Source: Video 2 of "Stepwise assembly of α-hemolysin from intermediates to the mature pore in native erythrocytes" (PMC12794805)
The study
Alpha-hemolysin is a small toxin that assembles into pores in the plasma membrane of host cells. The authors apply purified recombinant toxin to cultured HL-60 cells (a human leukemia line used as a stand-in for neutrophils) and to rabbit red blood cells, and study the cells by light microscopy and the toxin by cryo-electron microscopy.

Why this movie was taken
It is part of the light-microscopy description of toxin-treated HL-60 cells; Video 1 is the control HL-60 cell. Toxin was used at 100 nM in the imaging experiments. Red is Nile red, a lipophilic dye used to label membranes. The DNA dye DAPI was used in these experiments too, but only red is seen in the two frames checked. Imaging was on a Zeiss Elyra 7 Lattice SIM microscope with a 40x oil objective. Single panel; scale bar 5 µm. The frame interval, and the time between toxin addition and the first frame, are not stated.

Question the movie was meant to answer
What, if anything, happens to the membrane and shape of an HL-60 cell exposed to the toxin, and where on the cell?

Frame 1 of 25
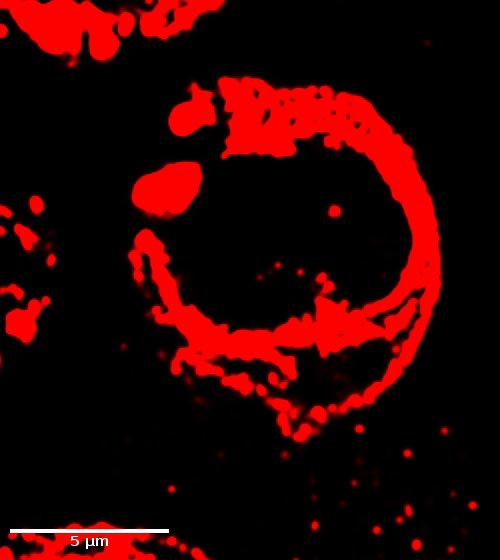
The subject is an HL-60 cell, a promyelocyte-like leukemia cell, whose plasma membrane normally holds ion gradients and is pinned to an actin cortex. Alpha-hemolysin is known to bind such membranes as monomers and assemble into heptameric pores about 1.4 nm wide at their narrowest, and Ca2+ entry follows in airway cells [PMC5198559]. Such leaks can swell a cell, loosen membrane from cortex and trigger vesicle shedding. The movie asks whether and where the membrane yields.

Nile red enters every lipid-rich structure, so the thick band is probably ER, mitochondria and other organelles packed between plasma membrane and nucleus. The nucleus is probably the large unstained interior, though no DNA signal confirms it. The cell, about 10 by 11.5 µm, already looks uneven. Along one lower flank a thin outer membrane stands nearly 2 µm off the organelle layer and encloses a dye-poor, pointed pocket, possibly a bleb. The untreated cell of Video 1 is rounder and has no such protrusion. The beaded look of the membrane is weaker evidence, because the untreated rim also breaks into beads where its signal is dim. On the upper left, large rounded lipid bodies beside an interrupted rim look like lipid droplets, and the untreated cell has the same trio and gap, so neither marks toxin damage. Lipid particles outside, about 0.16 per µm2 against 0.03 or fewer around the untreated cell, could be shed vesicles or debris. No pore could be resolved.

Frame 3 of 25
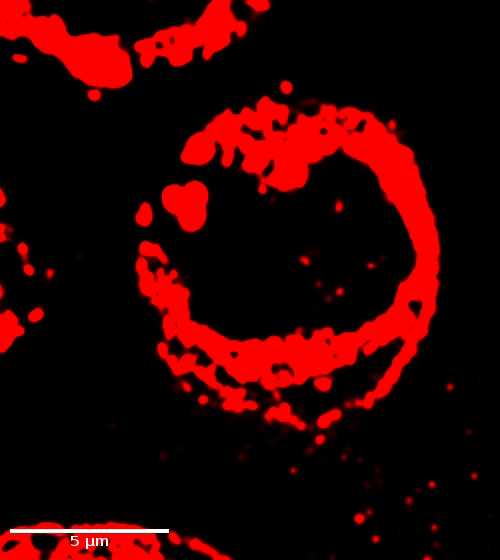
The HL-60 cell does not swell between these frames. Its section shortens by about 1 µm from top to bottom while its width hardly changes, which gives no support to osmotic ballooning through toxin pores so far. The fluid-like pocket on the lower flank also narrows as the organelle layer lies closer to the outer membrane, so if it is a bleb, it is not growing here. The membrane over it looks thin and beaded, but faint signal still bridges most of the breaks, so the pocket is probably still closed. The opposite flank keeps a smooth, thick band, so any weakness is local.

On the upper left, one large lipid-rich body now lies against the rim, and the other appears smaller and three-lobed with a small piece beside it. A cluster of rounded lipid droplets cut at a different level explains this most simply, since the untreated cell carries a similar trio. Neighbouring cells and the scattered particles change as well, so a shift in focal plane may explain much of the difference. Neither rupture nor vesicle release is shown.

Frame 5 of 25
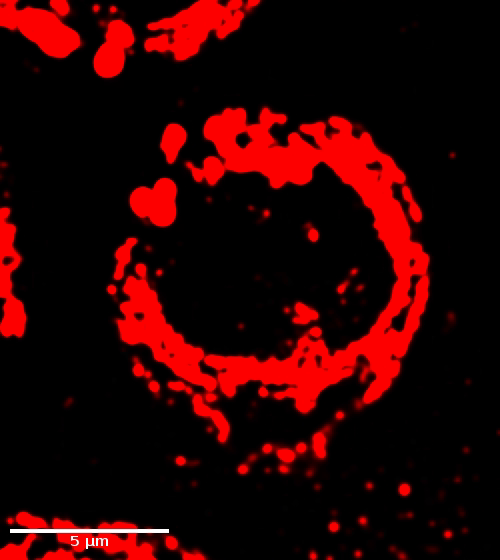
The membrane over the lower flank now bulges outward and loses continuity, as expected if it has come off the actin cortex and fluid is pushing it out. The dye-poor pocket deepens from roughly 1 to 2 µm over two frames, while the organelle layer beneath stays largely in place. The breaks widen first, with loose membrane ends angled outward, and then the outer boundary becomes a string of separate beads with a gap beside a dangling strip. Unlike before, even faint signal no longer closes the outline. So the pocket, which was not growing earlier, now behaves like a bleb whose membrane is fragmenting, or whose closed part lies outside the section. Ion and water entry through toxin pores could drive this, but the pores themselves are unseen.

The formerly solid opposite flank also shows slits between the outer membrane and the organelles. The untreated cell has dye-poor spaces of this kind under an intact rim, so they do not by themselves show that detachment is spreading. The three-lobed lipid body rounds up and becomes lobed again, as a droplet cluster turning or shifting through the section would. Specks increase and the inward lipid tuft seen in the first frame returns in the presumed nuclear region, perhaps envelope folds or a focus change. Whether beads detach is unresolved.

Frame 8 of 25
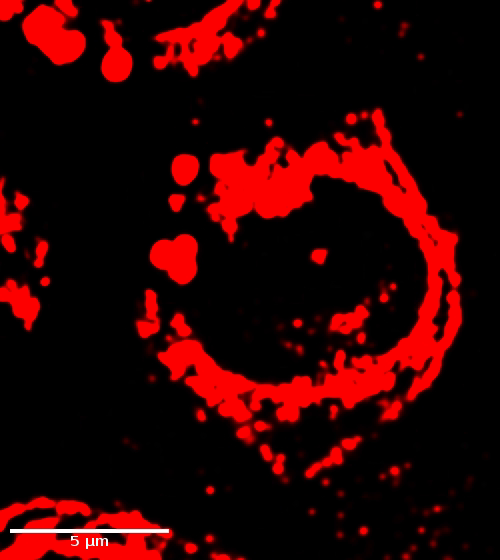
The HL-60 cell's outer membrane is now coming away from the organelle layer at a second site. On the upper right, a flap of outer membrane first lifts, then stands out as a stiff-looking strip about 1 µm beyond the organelles, with separate beads near its tip. Slits beneath it run down that flank. They partly close before reopening, so the layers probably separate in patches, still held by some cortical links.

On the lower flank, the pocket stays about 2 µm deep, but its beaded boundary changes from a curve to two rows converging on an open point. I called this a fluid-inflated bleb, but pressure should round the membrane, so slack, fragmented membrane held by tethers now fits better, although a single optical section could miss a closed surface. The inward lipid tuft joins the organelle layer and separates again, so it shows no steady nuclear change. The whole cell also shifts, and pores remain unseen.

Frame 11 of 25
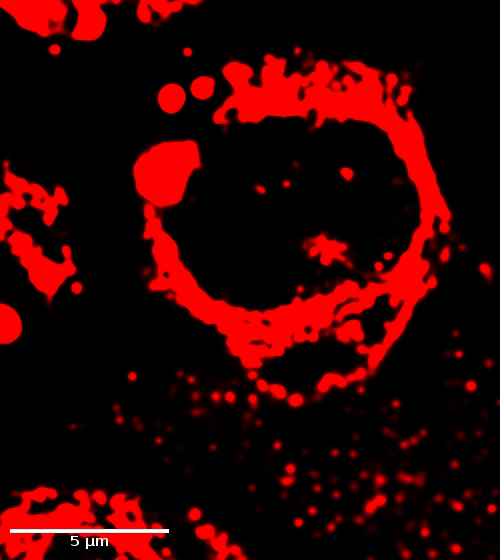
The HL-60 cell's weak lower flank loses its pocket and forms it again, so the membrane detachment there is reversible or moves in and out of the section. The converging rows first break into scattered beads and the space nearly vanishes. Then a rounded pocket about 3.5 µm wide returns, bounded by a chain that faint signal makes continuous and joined to an intact strip on one side. That shape weakens my earlier reading of slack, open membrane: a bleb that partly retracts and refills fits better, though a focus change could mimic it. In the same step the cell moves about 2 µm away from that side while the neighbour beyond the weak flank stays put, so the whole cell shifts, possibly tilting the section.

The stiff strip on the upper right does not persist, and the outer membrane there becomes beaded and frothy. The three-lobed lipid body becomes one mass about 2 µm across that touches the rim, probably the same droplet cluster cut at a fuller level, though merging is possible.

Lipid particles outside more than double in density over these frames, mainly beyond the weak flank. This is consistent with vesicle shedding, which alpha-toxin-treated airway cells are known to use to expel toxin [PMC7996177]. However, no bead is seen pinching off here.

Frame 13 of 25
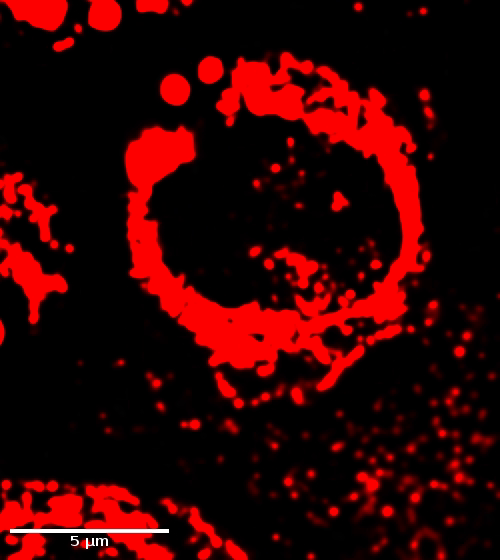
The HL-60 cell's pocket on the weak lower flank becomes shallower as the organelle layer bulges into it. Its enclosed area falls by roughly half, from about 3 to 1.6 µm2. The boundary now looks like a row of separate beads, and the strip beside it stands apart from the rim, but faint signal still links the beads into a closed outline. This fits a bleb that is partly retracting better than one that is falling apart, though the section may cut a folded surface differently each time.

Along the upper right, the frothy border opens into a mesh of slits and strands, so the separation of outer membrane from organelles there is recurrent. The cell narrows by about 0.5 µm, again without swelling.

Many more lipid specks surround the inward tuft and dot the presumed nuclear region. They could be vesiculated ER or nuclear-envelope folds, but a slightly different focal plane grazing the nuclear surface would look similar. Particles outside become denser still, and they extend several micrometres beyond the weak flank. That is consistent with shedding, but none is seen detaching.

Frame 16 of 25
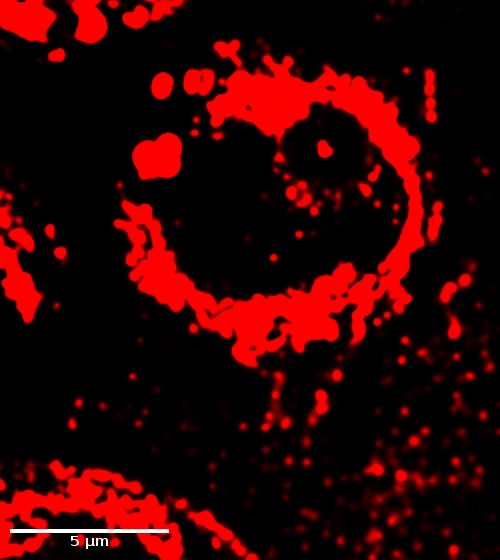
The HL-60 cell's detached membrane on the weak lower flank extends and then loses its outline. A fringe of strands becomes two beaded rows converging about 3 µm beyond the organelle layer, and faint signal joins them into a narrow closed loop. One frame later only short, separate bead chains remain, with no boundary between them. A narrow bleb that then opens, retracts or leaves the section would explain this, and so would slack membrane breaking up. No bead is caught detaching.

On the upper left, the large lipid body separates from the rim, leaving an interruption of about 4 µm in the organelle layer. The body looks like a droplet cluster and the untreated cell also lacks a continuous rim beside its cluster, so this is not evidence of a tear. The upper-right mesh closes into a solid band, so separation there is again reversible, while beaded strips lie just outside that side.

Inside, the tuft disperses, then specks gather around a rounded dye-poor space nearly 3 µm wide, enclosing a lipid-rich body that persisted throughout. This may be a nuclear lobe or a vacuole. The cell still does not swell.

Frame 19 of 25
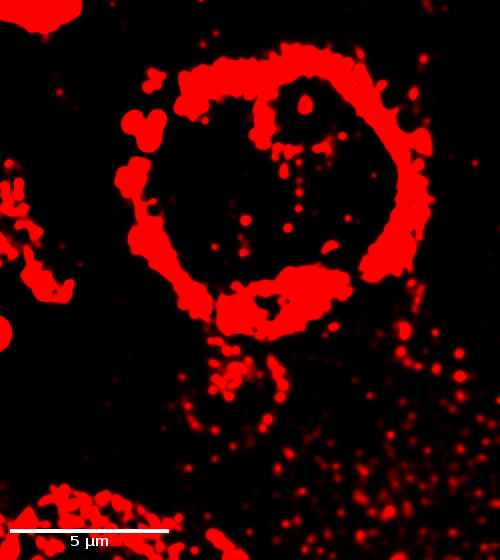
The HL-60 cell's weak lower flank again carries a bleb-like extension after appearing to lose it. The beaded rows vanish while the organelle layer stays continuous. Then a rounded, incomplete bead chain about 3 µm wide reappears, with a cluster of lipid particles inside. One persistent bleb with a patchy or dim membrane, moving through the section, fits this recurrence as well as repeated collapse and refilling does. The particles may be vesicles or organelle pieces entering it, but no transfer is seen.

The organelle layer then splits on the lower right and nearly separates at the bleb's base. On the upper left, lobed lipid bodies lie across the break, and one joins the rim below, so the interruption there depends on where the droplet-like bodies lie.

Inside, the rounded compartment loses its outline and its lipid-rich body is no longer distinct, with a hooked lipid strip nearby. Then the compartment returns around a lipid-rich body, now with a thick wall joined to the organelle layer. An infolded nuclear envelope or vacuole remains possible. The loss and return of the whole structure within two frames points to a change of focal plane. The cell still does not swell.

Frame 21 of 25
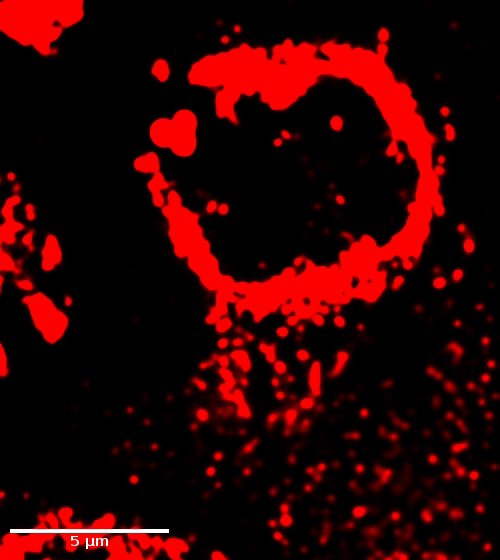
The HL-60 cell's bleb-like extension loses its outline again, leaving lipid beads and rods up to about 1 µm long spread 3-4 µm beyond the weak lower flank. The bead chain first gathers into a narrower pocket of beaded strands, then disperses, while small beads crowd the organelle layer's outer edge. This fits membrane breaking into tubules and vesicles, perhaps driven by toxin-induced Ca2+ entry. However, a section grazing a patchy bleb would also fill its area with fragments, and no piece is seen detaching.

The organelle layer closes its lower-right split, so that break was not lasting. On the upper left, the lobed, droplet-like body briefly merges with the rim below, then lies apart again, as a droplet cluster crossing the section would, so it gives no evidence of a membrane tear.

Inside, the rounded compartment's wall becomes an arc of specks and largely disappears, although its lipid-rich body remains. This weakens my thick-walled vacuole or infolded-envelope reading, unless the wall left the section. The cell still does not swell.

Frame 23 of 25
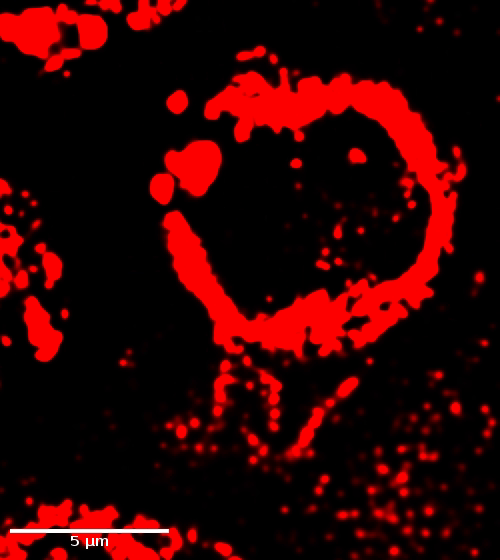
The HL-60 cell's weak lower flank again organises its scattered lipid beads and rods into lines. Two beaded rows leave the organelle layer, and a straighter strip about 3 µm long runs obliquely to meet them roughly 3.5 µm out, with little lipid between. Because the outline returns at a similar place and reach, the dispersal I read as membrane breaking into tubules and vesicles was probably not final. A persistent, patchy bleb or fold cut at different levels fits better, although loose fragments realigning cannot be excluded.

The organelle layer reopens slits on the lower right, so layer separation there is recurrent. On the upper left, a rounded lipid piece sits between the rim and the enlarged lobed body, as separate droplets of one cluster would. Along the top, short projections and nearby beads could be small blebs or shed vesicles, but no release is seen.

Specks return inside around the persistent lipid body, without its former wall. The cell has moved about 1 µm back toward the weak flank and still does not swell.

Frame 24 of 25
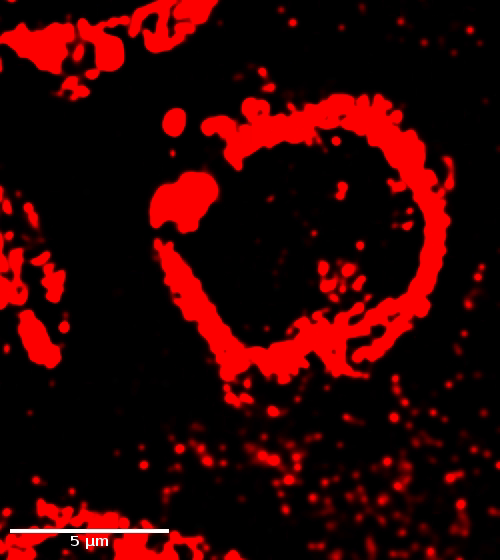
The HL-60 cell's bleb-like extension loses its outline once more: the two beaded rows and the oblique strip give way to scattered lipid particles, with only a short bead cluster still close to the weak lower flank. Particles remain densest on this side, which fits local shedding, but the earlier outlines returned after similar losses, so a patchy membrane leaving the section remains as likely as final fragmentation.

Next to it, the lower-right slits join into a longer cleft, leaving an outer strip free at one end, so layer separation deepens there for now. Along the top, a projection now looks like a rounded, nearly 1 µm bud with a tiny dye-poor centre, probably a small bleb still attached to the rim.

On the upper left, the rounded piece lies against the lobed body again, as droplets of one cluster would. Inside, specks cluster into larger bodies near the lower organelle layer, and the persistent body appears two-lobed. The cell still does not swell.

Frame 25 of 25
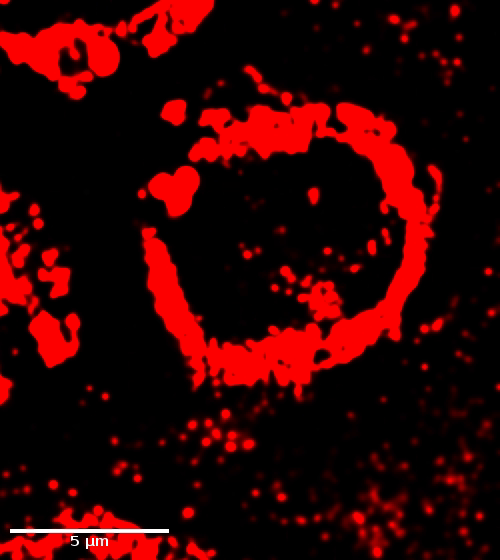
The HL-60 cell ends the movie without a closed outer membrane over its weak lower flank. The bleb-like outline does not return, leaving beads clustered 1-2 µm beyond a continuous organelle layer. This fits local shedding, but one frame cannot separate lasting fragmentation from a patchy membrane outside the section.

The lower-right cleft shrinks to a small hole, so its deepening was not lasting. Along the top, the rim loosens into lobes and nearly splits. The bud I called an attached bleb is no longer distinct, and the bead chain outside it cannot be traced to its release.

On the upper left, the droplet-like body is three-lobed again and the organelle layer remains interrupted, as in the untreated cell. Inside, lipid pieces gather into a meshed cluster about 1.4 µm wide, probably aggregated vesicles or folded membrane.

Overall, the cell shows a recurrent membrane protrusion on one flank and a growing field of lipid particles, without swelling, which argues against osmotic ballooning during this window. The untreated cell of Video 1 shows neither and keeps a nearly closed, rounded rim, so toxin is a reasonable cause, although each condition is represented by one cell.

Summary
Alpha-hemolysin is known to insert heptameric pores about 1.4 nm wide, and Ca2+ entry follows in airway cells [PMC5198559]. Such leaks can loosen plasma membrane from cortex and trigger blebbing or shedding. The movie gives no time interval, so times are frame numbers. Frames 2, 7, 12, 17 and 22 repeat the frame before, leaving 20 distinct images. At frame 1 the HL-60 cell already had a thin outer membrane enclosing a dye-poor pocket on its lower flank. By frame 5 that outline had opened into separate beads. A pocket returned at frame 11, was shallower at frame 13, and formed a narrow loop about 3 µm long at frame 15. Faint signal closed the outline in these three frames. It was lost at frame 18, returned as a partial chain at frame 19 and as rows at frame 23, and was gone at frames 24-25. Lipid particles outside rose from about 0.16 per µm2 at the start to 0.3 at frame 9 and 0.7 at frame 15, then stayed at 0.4-0.7. The cell did not swell and moved about 2 µm in one step between frames 10 and 11. A dim or patchy bleb moving through the section explains the recurrence as well as repeated fragmentation does.

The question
The movie answers partly. The toxin-exposed cell carries a recurrent bleb-like protrusion on one flank, reaching 3-4 µm, and a growing field of particles, rather than ballooning uniformly. The untreated cell of Video 1 stays round, 13-14 µm across, with a nearly closed rim, no protrusion and 0.03 or fewer particles per µm2. Other features are not toxin-specific. The untreated cell also has a rim gap beside three large rounded lipid bodies, dye-poor spaces beneath its rim, an internal lipid meshwork, and a rim that looks beaded where its signal is dim. Upper-right separation (frames 8, 13) and beading alone are therefore weak evidence. Shedding is plausible, but no release is seen. Pores are unresolved, the protrusion precedes frame 1, and focus changes and hard contrast limit the reading. The two conditions are one cell each.

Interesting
1. The smooth upper-left body is oval at frame 1 and three-lobed at frames 3, 18 and 25. The untreated cell has a similar trio, with lobes about 1.4 µm across. Nile red stains neutral lipid as well as phospholipid [PMC5665660], so both are probably lipid droplet clusters. Confidence is fairly high that they are not toxin damage and moderate that they are droplets, because unstimulated HL-60-derived neutrophils were reported to have almost none [PMC3731282]. A droplet-specific dye or perilipin label with fast z-stacks would test it.

2. A lipid body roughly 0.3-0.6 µm wide recurs inside the presumed nucleus in nearly every frame and moves with the cell, but it is not distinct at frame 18. Surrounding specks come and go, and at frames 16 and 19 they outline a rounded space around it. It could be a nuclear-envelope infolding or a nuclear lipid droplet. Its identity is a guess. DAPI, lamin and ER markers in three dimensions would distinguish these.

3. Particles accumulate on the weak-flank side, but in the lower-right sector they are generally denser 2-8 µm away than right beside the cell. They might be vesicles shed by this cell and stuck to the coverslip, or debris from another cell outside the plane or field. Alpha-toxin-treated airway cells do release toxin in vesicles [PMC7996177]. Confidence is low; a plasma-membrane protein label, annexin V and particle tracking from before toxin addition, with and without Ca2+, would help.

